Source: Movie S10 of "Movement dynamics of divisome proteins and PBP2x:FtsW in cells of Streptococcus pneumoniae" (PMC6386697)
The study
The authors film fluorescently tagged cell division and cell wall synthesis proteins in living Streptococcus pneumoniae, an ovoid bacterium, to learn how each one moves during division.

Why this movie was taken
It is part of testing the role of MapZ, a membrane protein that forms rings in dividing cells. EzrA, a protein that associates with the division protein FtsZ in rings at the division site, is tagged with GFP (green). Blue is the bright-field image and marks cell outlines; cell interiors look black. A ring seen side-on appears as a band. The paper compares mapZ+ and ΔmapZ (mapZ deleted) strains; the file has one unlabelled panel, most likely ΔmapZ (strain IU10540), but this is not certain. Live cells were imaged by TIRF microscopy, which lights only a slice of about 100-150 nm, so signal outside that slice is not seen. One frame per second, 0 to 180 s (clock printed in frames). Scale bar 1 µm.

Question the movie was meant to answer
Where is EzrA in these cells, and does its position or arrangement change over three minutes?

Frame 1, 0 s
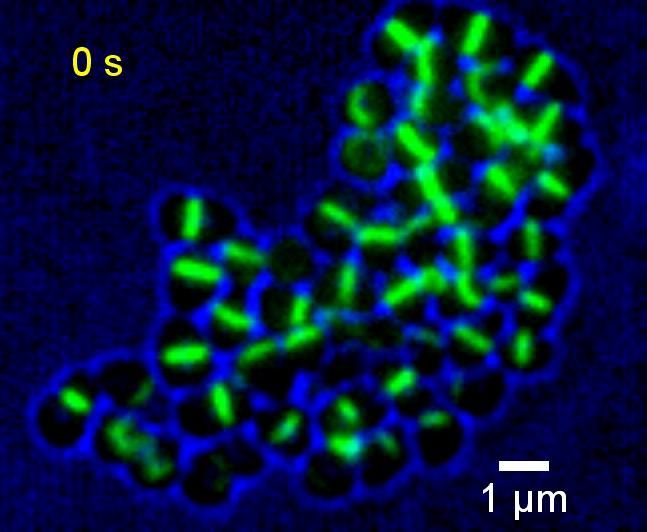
Each pneumococcus builds its division machine on a ring of FtsZ filaments under the membrane. EzrA, a membrane-anchored FtsZ partner, travels with that ring, so EzrA-GFP reports where the cell has set up division. The ring organises the enzymes that build septal and peripheral wall. In other work on this species, FtsZ filaments treadmill, gaining subunits at one end and losing them at the other, and EzrA follows them at about 30 nm per second. MapZ rings normally lead these filaments out to the equators of the future daughters. Without MapZ, EzrA instead streams late and imprecisely from the old septum into the daughters, which was rarely seen in cells that have MapZ [PMC8687745]. If this is the ΔmapZ strain, as is likely but not certain, the movie asks where EzrA assembles without that guide, and whether it streams within three minutes.

Most cells are already committed to a division plane: EzrA forms a compact band across the cell, the near face of a side-on ring. Some bands sit near mid-cell, but others lie toward one end or tilt, which would fit loss of MapZ guidance, although crowded cell borders make placement hard to judge. A few cells show an arc or diffuse signal, probably because they are tipped on end or still assembling a ring. Dim cells may simply hold their EzrA outside the thin TIRF slice. A single frame cannot show movement within a ring.

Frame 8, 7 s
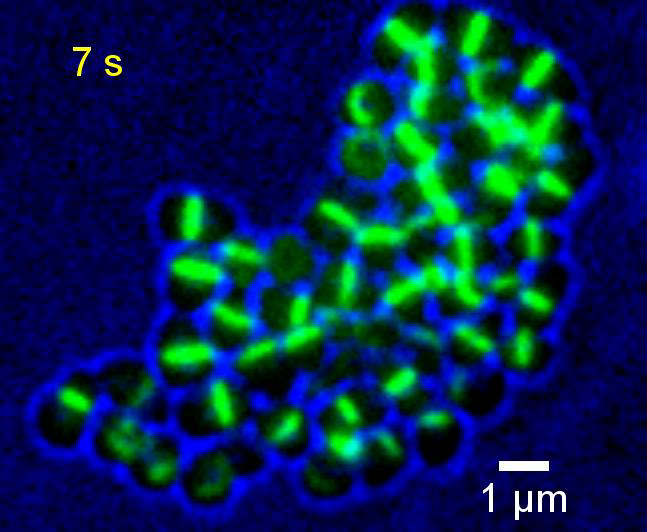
The established EzrA rings hold their places: band after band keeps the same position and tilt across its cell, including the off-centre ones, so the division planes are stable over seven seconds. That does not mean the molecules inside are still. Treadmilling measured for this protein group in pneumococcus is about 30 nm per second, which would carry a filament end only about 0.2 µm in this time, and a densely filled band would hide such turnover.

The weaker, less ordered signals are less steady. In one cell at the lower edge of the cluster, EzrA goes from faint flecks to a broader patch with a brighter side. In the two neighbouring cells with patchy EzrA, the patches shift in outline. EzrA there may be in loose, mobile filaments not yet packed into a ring, but a cell rocking or settling into the thin lit slice would look similar. The slight general rise in haze, also seen in a ringless cell, is probably focus rather than new EzrA.

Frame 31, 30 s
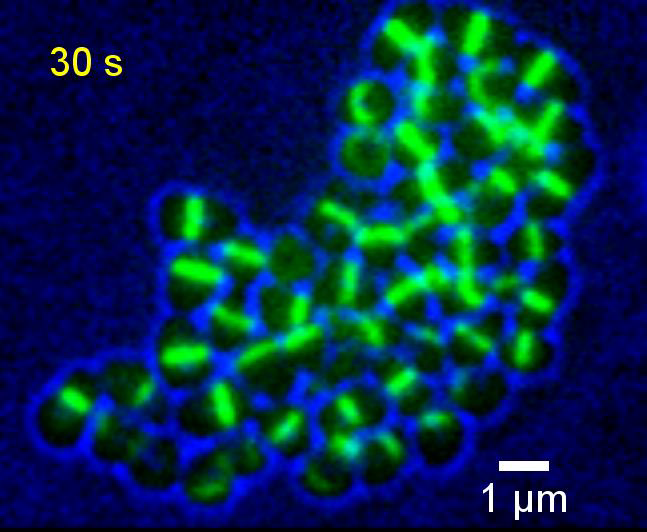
EzrA is being rearranged in cells without a finished ring, while most compact bands, including off-centre ones, keep their position and tilt, so their division planes hold for 30 s.

The two patchy neighbours empty one after the other: one has lost half its EzrA by about 15 s and nearly all of it by 20 s, and the other fades only after about 20 s, to weak flecks. Bleaching alone cannot explain this, because nearby bands stay bright. Meanwhile EzrA gathers into a short band in the cell just above them, a diagonal streak emerges from haze in the middle of the cluster from about 10 s, and a faint patch appears in a small cell at the lower edge. Near the opposite edge, a dense EzrA mass extends an arm that reaches about 0.5 µm to one side by 20 s, so not every bright assembly is a settled ring.

At about 30 nm per second, a treadmilling filament end would cover roughly 0.7 µm in this interval, close to a cell's width. Sparse filaments could therefore assemble in, or stream out of, the thin lit slice. Nothing here shows EzrA passing between cells, and slight rocking of a cell remains an alternative.

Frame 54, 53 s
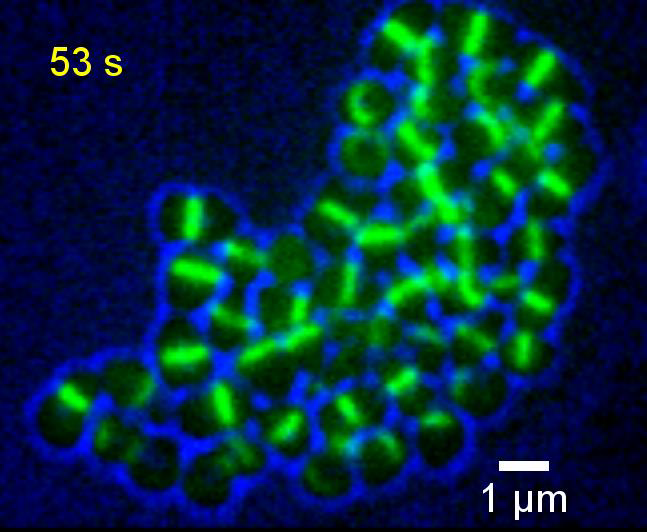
Most established EzrA rings still keep their place and tilt, including off-centre ones, so these division planes now hold for 53 s. The weaker assemblies keep turning over, and one dense assembly drains.

In the lower-edge cell that had built up a broad patch, EzrA breaks into flecks and is almost gone by 53 s, with most of the loss after 45 s. Its small neighbour gains over the same time, its streak becoming about half as bright again, so EzrA may be streaming from one to the other, though no crossing is resolved. The diagonal streak in the middle of the cluster peaks near 36 s and then fades to haze, and the short band above the two patchy cells also brightens to 36 s and then weakens, so neither has become a lasting ring. Near the cluster's opposite edge, the dense mass loses its side arm and tightens into a short band by about 36 s. At a junction of cells on the lower margin, a compact bright assembly loses about a quarter of its signal.

Sparse FtsZ filaments carrying EzrA are probably assembling, treadmilling and dispersing before some stabilise as rings. The band beside the draining assembly does not dim, so bleaching does not explain these local losses; small focus or cell-tilt changes could contribute.

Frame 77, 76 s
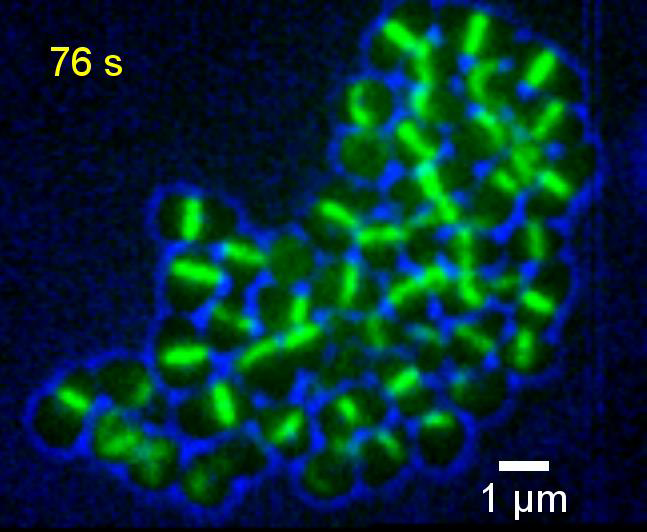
EzrA returns to cells that had nearly lost it, so those losses were reversible. In the outer of the two patchy neighbours, EzrA rebuilds from about 53 s as a streak along its far side, with a patch at the shared border by about 60 s. By 66 to 74 s it lies across that cell in two or three parallel streaks, one running unbroken over the border, and by 76 s EzrA is spreading into the partner that was almost empty at 53 s. In the adjacent lower-edge pair, the smaller cell's flecks fade after 57 s, and a patch reappears in its larger neighbour near 76 s.

These streaks are probably bundles of FtsZ filaments streaming over membranes that have no settled ring, as described for cells lacking MapZ. The unbroken signal would fit filaments passing between still-joined daughters, but the blur of the microscope could also merge two bundles lying either side of the border. The opposite changes in the lower-edge pair also fit rocking into and out of the lit slice.

Near the opposite edge, EzrA condenses from haze into an irregular patch. Meanwhile most compact rings, off-centre ones included, keep place and tilt through 76 s, so instability stays mostly with unfinished assemblies.

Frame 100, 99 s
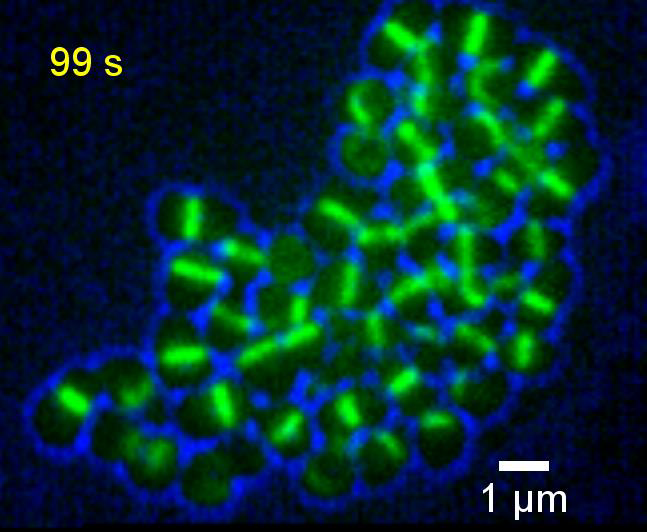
Unfinished EzrA assemblies briefly take ring-like form and then lose it, while compact rings, off-centre ones included, keep place and tilt through 99 s. In the two patchy neighbours, EzrA condenses from broad haze into a short streak in each cell by about 84 s. The outer cell then fades from about 88 s and by 99 s is nearly empty except beside its partner, whose streak loosens again into a patch. Sparse FtsZ filaments probably bundle and treadmill apart before enough align to hold a ring. The outward-to-inward order would fit filaments moving toward the shared border, but slight rocking remains possible and no crossing is resolved.

Elsewhere EzrA gains order. In mid-cluster, haze becomes a short band that persists from about 84 s, in the place where a streak had formed and dispersed before. Along the lower edge, one established band brightens without moving, so it is probably collecting more filaments or sitting more fully in the lit slice. Near the opposite edge, the irregular patch loosens at the end, so it was not yet a settled ring.

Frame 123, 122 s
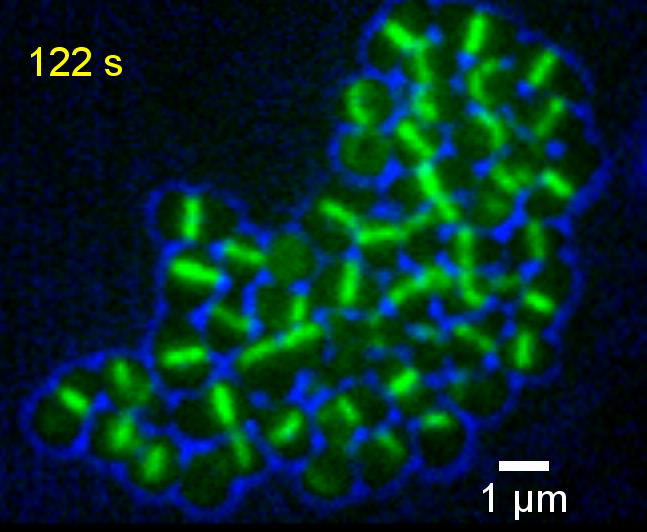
Unfinished EzrA assemblies become ring-like again, this time in several adjacent cells. In the two patchy neighbours, EzrA near their shared border thins to weak haze by about 107 s, then gathers from 110 s into a bright, short streak across each cell by 118 s. The cell just above them turns its patch into a V, then a clearer streak with a weaker side arm. In the lower-edge pair, the smaller cell is almost empty at 105 s, gains a speck at its border by 108 s, and has a slender band by 118 s, while its larger neighbour hardly changes.

That band grows from the border inward, its tip advancing at roughly 25 nm per second to reach about 0.65 µm in all. This is close to the published treadmilling speed of about 30 nm per second, so it probably reports FtsZ filaments extending across the cell, with the first part already assembled outside the lit slice. The nearby established rings do not brighten, which argues against a general focus change.

The mid-cluster band disperses. Most compact rings hold place and tilt, but one long-standing band on the lower margin swells near 103 s, sends out a side arm by about 114 s and then dims by about a third, so an apparently settled ring can also come apart.

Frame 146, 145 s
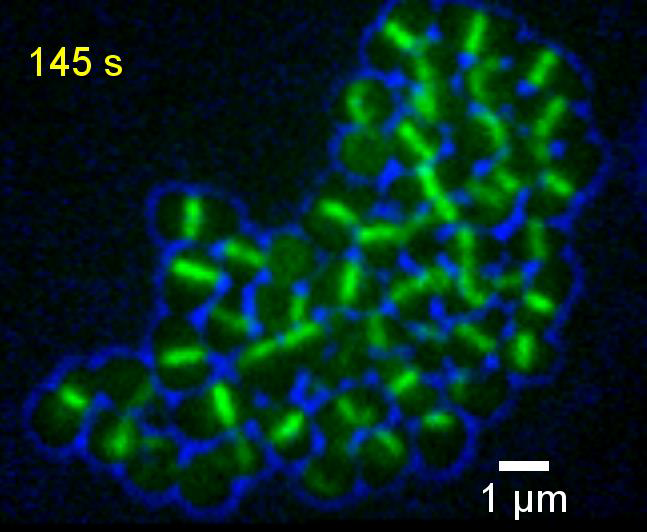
The synchronous streaks of the last interval did not mature: the unfinished EzrA assemblies come apart again, each on its own schedule. The cell above the two patchy neighbours loses its main streak by about 130 s, keeping only the weaker side arm along its border. Of the two neighbours, one thins to a slender streak near 134 s, then re-broadens into a patch. The other loosens into haze and is nearly empty by 145 s. In the lower-edge pair, the smaller cell's new band weakens but persists, with a faint second strand beside it near 130 to 135 s, and the larger cell stays nearly empty. A short mid-cluster band reappears from about 134 s in its former place.

Sparse FtsZ filaments probably align briefly, then treadmill or depolymerise apart before enough accumulate to stabilise a ring. The compact ring in the end cell beside them holds its place, which argues against that whole arm tilting, though single cells could still rock.

Most other compact rings, including off-centre ones, also hold place and tilt through 145 s. The lower-margin band that had sent out a side arm stays thin and dim, and by 145 s faint EzrA appears on its other side.

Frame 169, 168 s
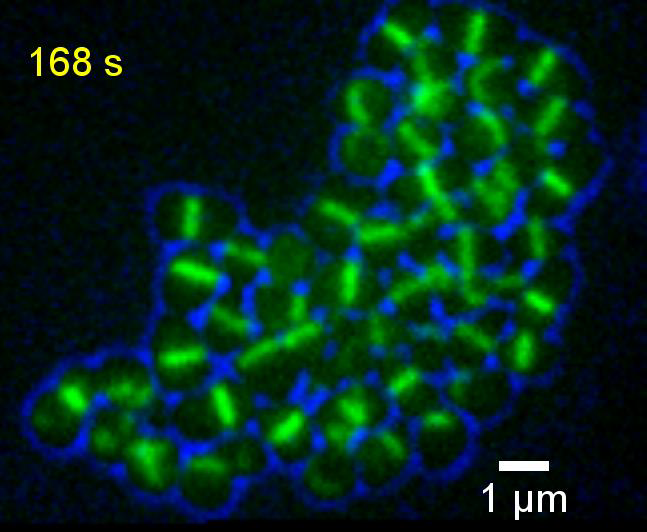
EzrA moves out of some assemblies as others grow next to them. Of the two patchy neighbours, the one nearly empty at 145 s gains flecks by about 153 s, then a bright, broad patch by 160 s, while its partner thins to scattered flecks. The cell above them, left with only a side arm, refills with a loose patch from 164 s. In the lower-edge pair, the smaller cell's band fades after about 160 s as a short streak forms in the larger one. In the end cell, the ring brightens briefly from about 165 s and a faint speck appears at the cell's far side.

The lower-edge pair has now made such an exchange several times, whereas the patchy neighbours mostly rose and fell together until this interval. Filaments redistributing within still-joined daughters would fit, but separate assembly in each cell, or rocking, would look alike, and no crossing is resolved.

Most compact rings, off-centre ones included, still hold place and tilt through 168 s. Two long-standing bands do not: the splayed one on the lower margin refills as a broad, loose patch, and at the opposite end of the cluster EzrA swells into a patch beside the lower part of a band, whose upper part has become faint. Most finished rings are stable, but a few loosen.

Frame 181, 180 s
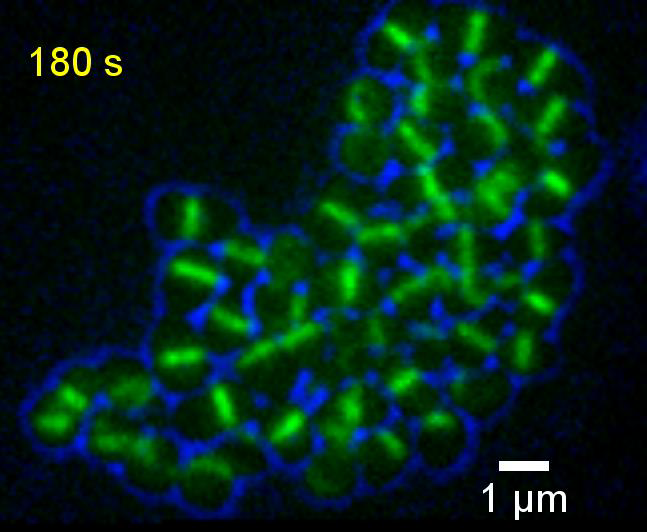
The end cell beside the patchy neighbours now carries a second EzrA assembly: a faint speck at the far side of the cell, seen from about 168 s, extends into a short, broad band by 180 s, while the ring keeps its place and tilt. The band grows from one end, its tip advancing at roughly 40 nm per second, near the published treadmilling speed of about 30 nm per second, so FtsZ filaments are probably extending across the cell. It starts about 0.6 µm from the ring. The ring falls back from its brief rise to the level it held before 163 s, so it shows no net loss that would mark it as the source. In the description of cells without MapZ, EzrA streams from septum to new sites, which this could be, but whether it becomes a real ring is unknown.

Of the patchy neighbours, one loses its bright patch, most of it by 178 s. Its partner does not gain signal overall, but its flecks line up into a short streak reaching their shared border. At the opposite end, the compact patch thins to a narrow streak, and I cannot call it a ring.

Over three minutes, most compact rings, off-centre ones included, stayed put while unfinished EzrA assemblies kept reorganising, which fits filament streaming before ring consolidation. Without a mapZ+ comparison, this movie cannot attribute that to MapZ loss.

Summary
Pneumococcus divides at a ring of FtsZ filaments under the membrane. EzrA travels with FtsZ, so EzrA-GFP shows where division is being set up. In other work FtsZ filaments treadmill, so a ring can stay in place while its subunits turn over, and in cells lacking MapZ EzrA streams imprecisely from septum to daughters [PMC8687745]. Most cells held a compact EzrA ring, seen side-on as a band, that kept its place and tilt from 0 to 180 s: of 18 bands followed, 17 moved less than 0.15 µm and turned less than 10°. The brightest bands are saturated for much of the movie, so turnover inside them cannot be judged.

Cells without a settled ring behaved differently. Two patchy neighbours lost nearly all their EzrA by about 36 s, refilled from 53 to 84 s through parallel streaks, dimmed, formed streaks together by 118 s, and diverged only after about 145 s. A lower-edge pair repeatedly gained in one cell as the other lost. By 180 s an end cell showed a second assembly beyond its ring. Filaments probably align, stream and disperse repeatedly before enough accumulate to hold a ring, though single cells rocking through the thin TIRF slice could contribute.

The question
EzrA lies mainly in bands across the cells, some near mid-cell and others off-centre or tilted, and in a minority of cells in patches, flecks or arcs. Most bands do not move over three minutes (compare 0, 99 and 180 s). The loose assemblies change position and form within seconds to tens of seconds (30, 76, 118, 145 and 180 s). A few dense assemblies also change: one on the lower margin drains from about 20 to 70 s, the band beside it splays from about 108 s, and one at the opposite end loosens after about 120 s.

The movie answers where EzrA is and whether it rearranges clearly, but MapZ's role only partly: the loose, shifting EzrA resembles the streaming published for ΔmapZ cells, but the strain is uncertain, there is no mapZ+ comparison, and crowding makes equators hard to place.

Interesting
1. EzrA forms a streak unbroken across the border of the two patchy cells just before the emptier one fills (70 to 78 s), and the lower-edge pair trades signal (53, 76, 168 s). Still-joined daughters may share streaming filaments. Low to moderate confidence, since blur could bridge the border. Bleach one partner and see whether the other loses signal; a membrane dye would show whether they are separated.

2. Two new bands grow from one end, at roughly 25 nm per second (108 to 122 s) and 40 nm per second (171 to 180 s), near the published treadmilling speed. The growth is fairly certain, the origin is not: the end cell's ring shows no net loss as its second band appears. Photoconvert EzrA in the ring, and film FtsZ with EzrA for longer, to find where the filaments come from and whether the band lasts.

3. A mid-cluster streak forms three times in the same place, peaking near 36, 92 and about 154 s, and disperses between. Filaments may reassemble at a remembered site, or one bundle may circle the cell and pass through the lit slice each time. At about 30 nm per second, a lap of a cell roughly 0.9 µm wide would take about 95 s, longer than the interval, so one bundle alone fits poorly. Low confidence. Image the whole cell, stood on end, in mapZ+ and ΔmapZ strains.

